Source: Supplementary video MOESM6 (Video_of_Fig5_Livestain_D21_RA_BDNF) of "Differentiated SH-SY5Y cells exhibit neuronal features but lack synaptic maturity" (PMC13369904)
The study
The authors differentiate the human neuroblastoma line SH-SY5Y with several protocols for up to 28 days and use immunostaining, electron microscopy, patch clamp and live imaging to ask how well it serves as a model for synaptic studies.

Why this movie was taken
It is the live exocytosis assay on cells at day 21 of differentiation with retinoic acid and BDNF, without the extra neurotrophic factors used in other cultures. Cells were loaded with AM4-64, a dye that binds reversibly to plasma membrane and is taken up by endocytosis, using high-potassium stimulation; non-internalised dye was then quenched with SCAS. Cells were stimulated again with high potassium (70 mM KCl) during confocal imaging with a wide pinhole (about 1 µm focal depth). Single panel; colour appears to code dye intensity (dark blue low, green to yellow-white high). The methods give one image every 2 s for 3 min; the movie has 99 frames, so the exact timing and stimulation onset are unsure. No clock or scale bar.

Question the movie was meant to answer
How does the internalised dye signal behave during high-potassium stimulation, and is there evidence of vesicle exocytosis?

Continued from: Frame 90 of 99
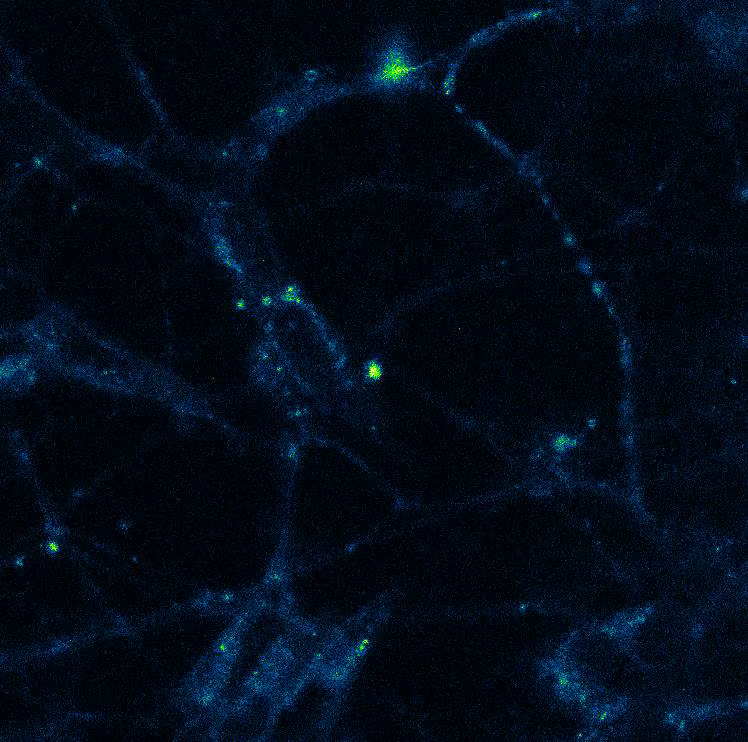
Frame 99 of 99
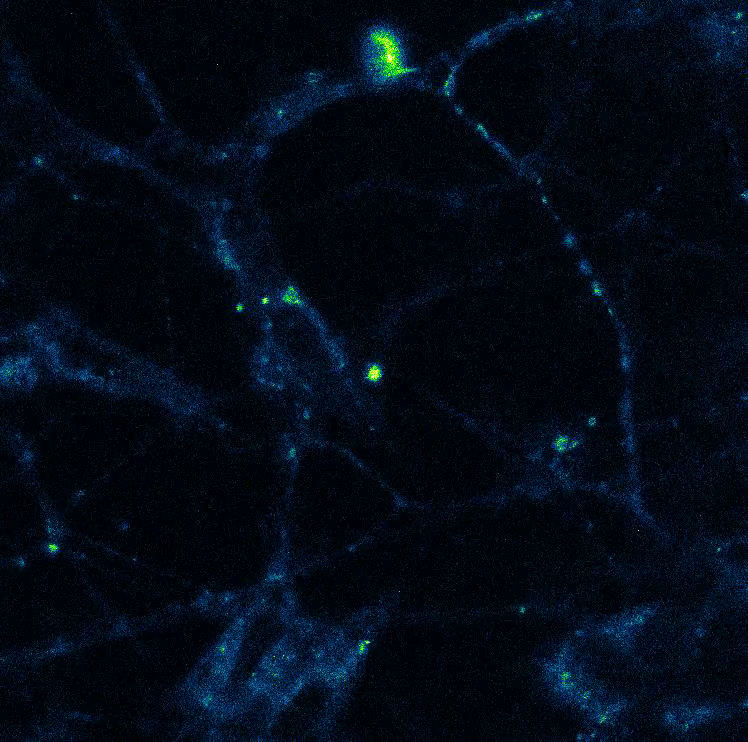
The cells end the recording with most of their internalised AM4-64 still in place. The middle punctum at the central soma's edge, already returning at frame 90, becomes small and intense by frame 91 and stays so, the neighbouring cell's body again shows a bright rim, and the long neurite's beads sharpen. The typical bright punctum is back at its level before frame 10. This confirms that the dimming at frame 88 was focal, and no new lasting change in the medium followed it.

A few tiny puncta inside the central soma fade by frame 99; bleaching, focus or single fusions could each explain that. The body at the lower-left neurite junction, the clearest lasting loser of dye, ends at about 70% of its early signal after a small recovery, which favours focus for part of its loss. The large round body on the neurite shows dye over a taller area from about frame 93, probably loosely attached debris or a dying cell tilting into the plane. The small upper-left carrier makes only a minor shift, still labelled.

Overall, the cells show endocytic uptake and organelle transport, but no lasting, coordinated unloading from the beads. Retained endosomes or lysosomes fit best. Without a stimulus mark or positive control, this cannot rule out sparse release, or a failure of the potassium to reach or depolarise the cells.

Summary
These SH-SY5Y cells form a network of flattened somata and branching neurites, and they hold AM4-64 in membrane taken up during loading. Depolarisation should open calcium channels and make releasable vesicles fuse, so that their puncta lose dye for good, as FM4-64-loaded terminals of cerebellar neurons do in potassium (PMC2225589). Instead, over about 196 s at the stated rate, most larger dye-filled compartments keep their label. The beads along the long neurite are still labelled at frame 99, as are the organelles at the central soma's edge. The medium between the cells brightens at frame 10, falls by about a third at frame 12 and never returns, which probably marks solution being added at about 18 to 22 s. Abrupt dimming at frames 10 to 11 reverses by frame 12, and that at frames 87 to 90 reverses by frame 91, so both were probably focal. The diffuse haze falls, mostly early. The clearest lasting loss is local: a body at the lower-left neurite junction fades to about 60% between frames 12 and 36. Meanwhile organelles travel: one moves at the central soma's edge in short steps before frame 11, and a small upper-left carrier runs out and back between about frames 43 and 79. Endosomes or lysosomes fit this behaviour best.

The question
The movie answers this partly. The internalised dye is largely retained: the typical bright punctum drops by about a fifth at frames 10 and 88 but is back at its starting level at frame 99, and about one in eight ends below half. I see no clear evidence of vesicle exocytosis. Most candidates recovered: the process punctum (frames 10 to 12), the long neurite's brightest bead (dim at about 59 to 66) and the central soma's middle punctum (87 to 91). The lower-left junction body did not fully recover. Its fading follows the bath change and the beads do not fade with it, so uniform bleaching is not the cause, but its neighbours brightened when the beads dimmed, so a focal difference is at least as likely as release. The companion day-21 recording with extra trophic factors also has an abrupt disturbance, at frame 14, but no lasting fall in the medium, so the onset here remains inferred. Sparse fusion or partial release could be hidden, and with no positive control in view the movie cannot show that these cells are incapable of release.

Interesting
1. The carrier in the upper-left network pauses, runs past its neurite's bend and reverses to it with its dye intact. This suggests endosomal transport by opposing motors. I am confident of the movement, but the identity and motors are guesses. Co-imaging Rab5, Rab7 or LAMP1 and applying nocodazole would test them, and a marked potassium pulse would show whether depolarisation affects transport.

2. The neighbouring cell's large body appears ring-like in several frames, suggesting dye in the limiting membrane of an enlarged endosome or lysosome. A bulk endosome is another possibility; in central neurons strong activity forms these, and they refill the reserve vesicle pool (PMC6899846). Confidence is moderate, because focus changes its shape. Z-stacks with LAMP1 or LysoTracker, or correlative electron microscopy, would resolve it.

3. The long neurite drifts about 5% farther from the central soma, yet its beads keep their spacing while carriers elsewhere travel. The beads could be varicosities holding anchored organelles, or swellings from early neurite damage. Confidence in their stability is high, in their identity low. Synaptophysin and bassoon staining, calcium imaging and synaptophysin-pHluorin during potassium would test for release sites; tubulin integrity and viability dyes would test for damage.

